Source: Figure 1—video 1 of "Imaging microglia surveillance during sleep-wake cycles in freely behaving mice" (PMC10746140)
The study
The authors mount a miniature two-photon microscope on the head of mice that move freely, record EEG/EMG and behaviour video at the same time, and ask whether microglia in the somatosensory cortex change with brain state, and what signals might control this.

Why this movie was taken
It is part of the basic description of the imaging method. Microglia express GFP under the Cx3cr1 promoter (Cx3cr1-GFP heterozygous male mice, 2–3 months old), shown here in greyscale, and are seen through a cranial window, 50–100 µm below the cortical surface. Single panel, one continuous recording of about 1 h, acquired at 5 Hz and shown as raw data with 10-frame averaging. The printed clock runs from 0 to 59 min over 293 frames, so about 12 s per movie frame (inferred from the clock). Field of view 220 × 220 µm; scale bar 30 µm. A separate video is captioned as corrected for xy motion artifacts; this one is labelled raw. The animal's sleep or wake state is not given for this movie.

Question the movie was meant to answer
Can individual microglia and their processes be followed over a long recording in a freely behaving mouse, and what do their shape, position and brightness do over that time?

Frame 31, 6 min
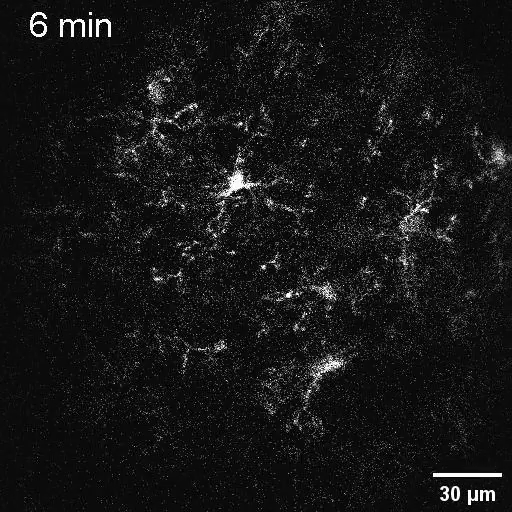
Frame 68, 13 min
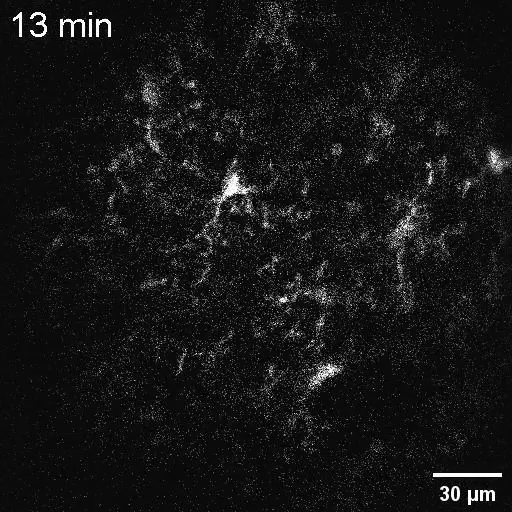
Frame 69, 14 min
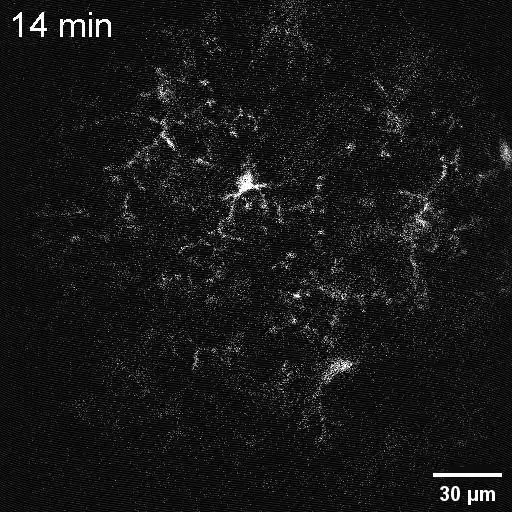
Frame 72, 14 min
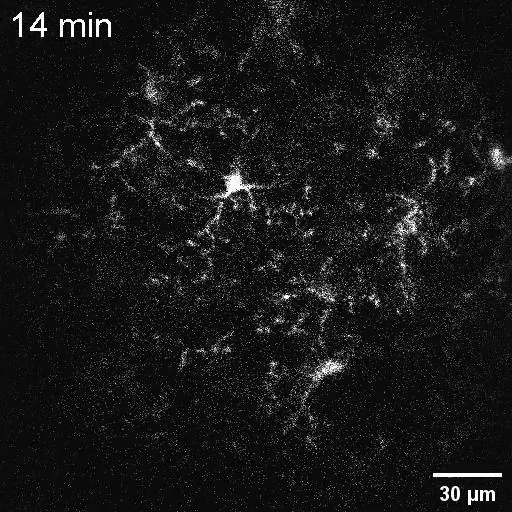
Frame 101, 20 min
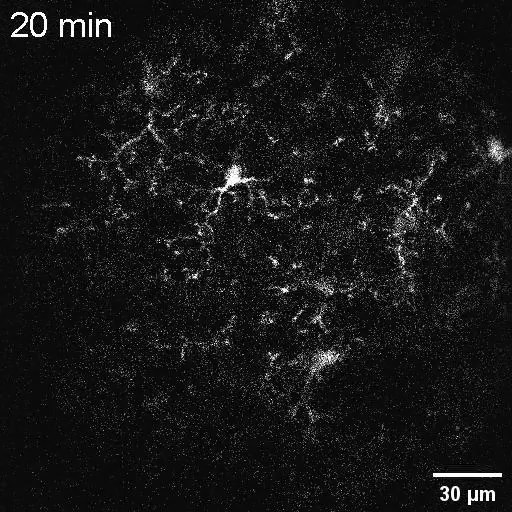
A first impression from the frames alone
One swelling persists for over 50 min while its twigs turn over and its apparent parent soma fades. Seen: a compact bright swelling sits on a lateral process of the below-centre cell by about 5–6 min. It keeps nearly the same offset from the compact soma until about 58 min. Around it, lateral twigs grow, branch and shrink, and by 51–58 min it has become the top of a curved, hook-shaped process. The below-centre soma dims to a haze over the same time, but the swelling stays crisp. Established: bulbous contacts on synapses usually last minutes, and contacts on neuronal cell bodies can last longer. Inference: it may be a docked contact site or a fixed branch node that anchors sampling. Its staying sharp while the soma dims also raises the possibility that it belongs to a different cell.

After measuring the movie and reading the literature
One microglial bead holds still for an hour
In one recording from a freely moving mouse, one bright bead on a branch of a brain immune cell stayed at the same spot and kept the same brightness for the whole hour while the fine branches around it changed; whether it is a fixed branch junction, a docked contact or an inclusion was not tested.

The limits come first. There is one bead, one cell and one recording; no z-stack, no second colour and no labelled partner. What the bead is, and why it stays, cannot be tested here.

Microglia in healthy cortex keep their cell bodies and main branches in place while fine tips probe the tissue. The first reader noticed one bead on a side branch of a cell below the centre that stayed put while its surroundings changed.

That is real, and it starts earlier than reported. After registration the bead is present in 36 of 36 time blocks, about 2-2.6 um wide, with no dropout in 37-second averages. In the authors' corrected movie it shifts by up to 1.3 um; in my own registration of the raw movie it shifts by 0.14 um per axis from start to end, so the small creep is not biological evidence.

Lasting an hour is not unusual: 11 of 1762 blobs do so in the corrected movie, 25 of 2646 in the raw one, and some sit on branches of other cells. Being the only strong one is not robust either (1 of 238 in one registration, one of 4 of 732 in the other). Its steadiness is what stands out: brightness response varies 1.4-fold, against 2.3-4.5-fold for the other ten. Some display clipping helps.

The twigs around it turn over completely by the end (correlation -0.05), the lowest of nine nodes compared but equal to the next at -0.04. That does not make it an organiser of sampling. The parent soma dims, but the compact soma also dims and another brightens, which points to slow focus drift; the axial resolution is 6.53 um. The late hook may be growth or focus: a fixed threshold shows it lengthening, a relative one does not.

An early ridge joins the bead to the below-centre soma, though 13% of arbitrary bright pairs do as well. My best reading is a stable branch node, about 55%. Its steadiness beyond the other nodes counts against a plain in-plane node and keeps two rivals open: a docked contact and an inclusion.

Microglia are known to hold contacts with nodes of Ranvier for one to three hours in spinal cord (PMC8410814), against about four minutes on spines (PMC9586953) and 5-15 minutes on vessels (PMC8932534). The source paper reports stable gross shape with moving ends, and I found no single-node lifetime in it. The second movie is the same recording. A z-stack with labelled neurons, axon nodes and vessels would decide.

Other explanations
1. Docked long-lived contact (about 22%). FOR: the unusual steadiness; 1-3 h contacts are published at nodes of Ranvier (PMC8410814). AGAINST: no partner labelled; several twigs leave it, so it is not a terminal bulb; no clear round shadow beside it. Not excluded.
2. Organelle or autofluorescent inclusion in the process (about 15%). FOR: brightest and steadiest non-somatic spot, 1 of 11. AGAINST: 2-2.6 um across, continuous with GFP branches; young mice. One channel cannot exclude it.
3. Belongs to another cell (about 6%). FOR: link lost late, and the ridge test is weak. AGAINST: early ridge; the soma's dimming is shared by the compact soma.
4. Successive beads or registration error (<2%). AGAINST: no dropout at 37 s; both registrations agree.
5. Twig turnover is only focus drift: not separable in one plane. Against it for the hook: with a fixed threshold its contiguous length rises from about 2 um to 8 um (about frames 121-150) and 19 um (from about frame 253), as outgrowth would; with a relative threshold there is no clear advance.

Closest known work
Nearest: PMC8410814 (passages opened), CX3CR1-GFP mouse spinal cord in vivo: microglia contacts with nodes of Ranvier kept through most of 1-h and 3-h movies. Same: a microglial site held for an hour while the cell's shape varies. Differs: labelled partner, many pairs, spinal cord; here cortex, freely moving, no partner, n = 1.
PMC10746140 (source, opened): same recording; stable gross shape, motile ends.
PMC9586953 (opened): spine contacts about 4.4 min on average.
PMC8932534 (opened): vessel contacts 5-15 min on average, repeat visits to the same sites.
PMC12782555 (opened): mentions somatic purinergic junctions; own long contacts are by reactive microglia.
PMC6220592 (opened): no contact lifetime in the passages found.
Cserep 2020 was only seen cited, not read.
Left as new: only the description of one hour-long, unusually steady bead in a freely moving mouse.

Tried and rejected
First registration failed on a library argument and was replaced. The neuronal shadow search gave nothing clear. The hand-drawn link path was replaced by a minimum-cost path with a null. Hub of special turnover: at the low end of 9 nodes but not separated from them. Soma fading on its own: rejected, other somata also change. 'Only blob of 238 to last the hour': not robust, 4 of 732 in the other registration. Creep as a sign of a vertical process: withdrawn. 'Hook only comes into focus': withdrawn, since the two thresholds disagree.

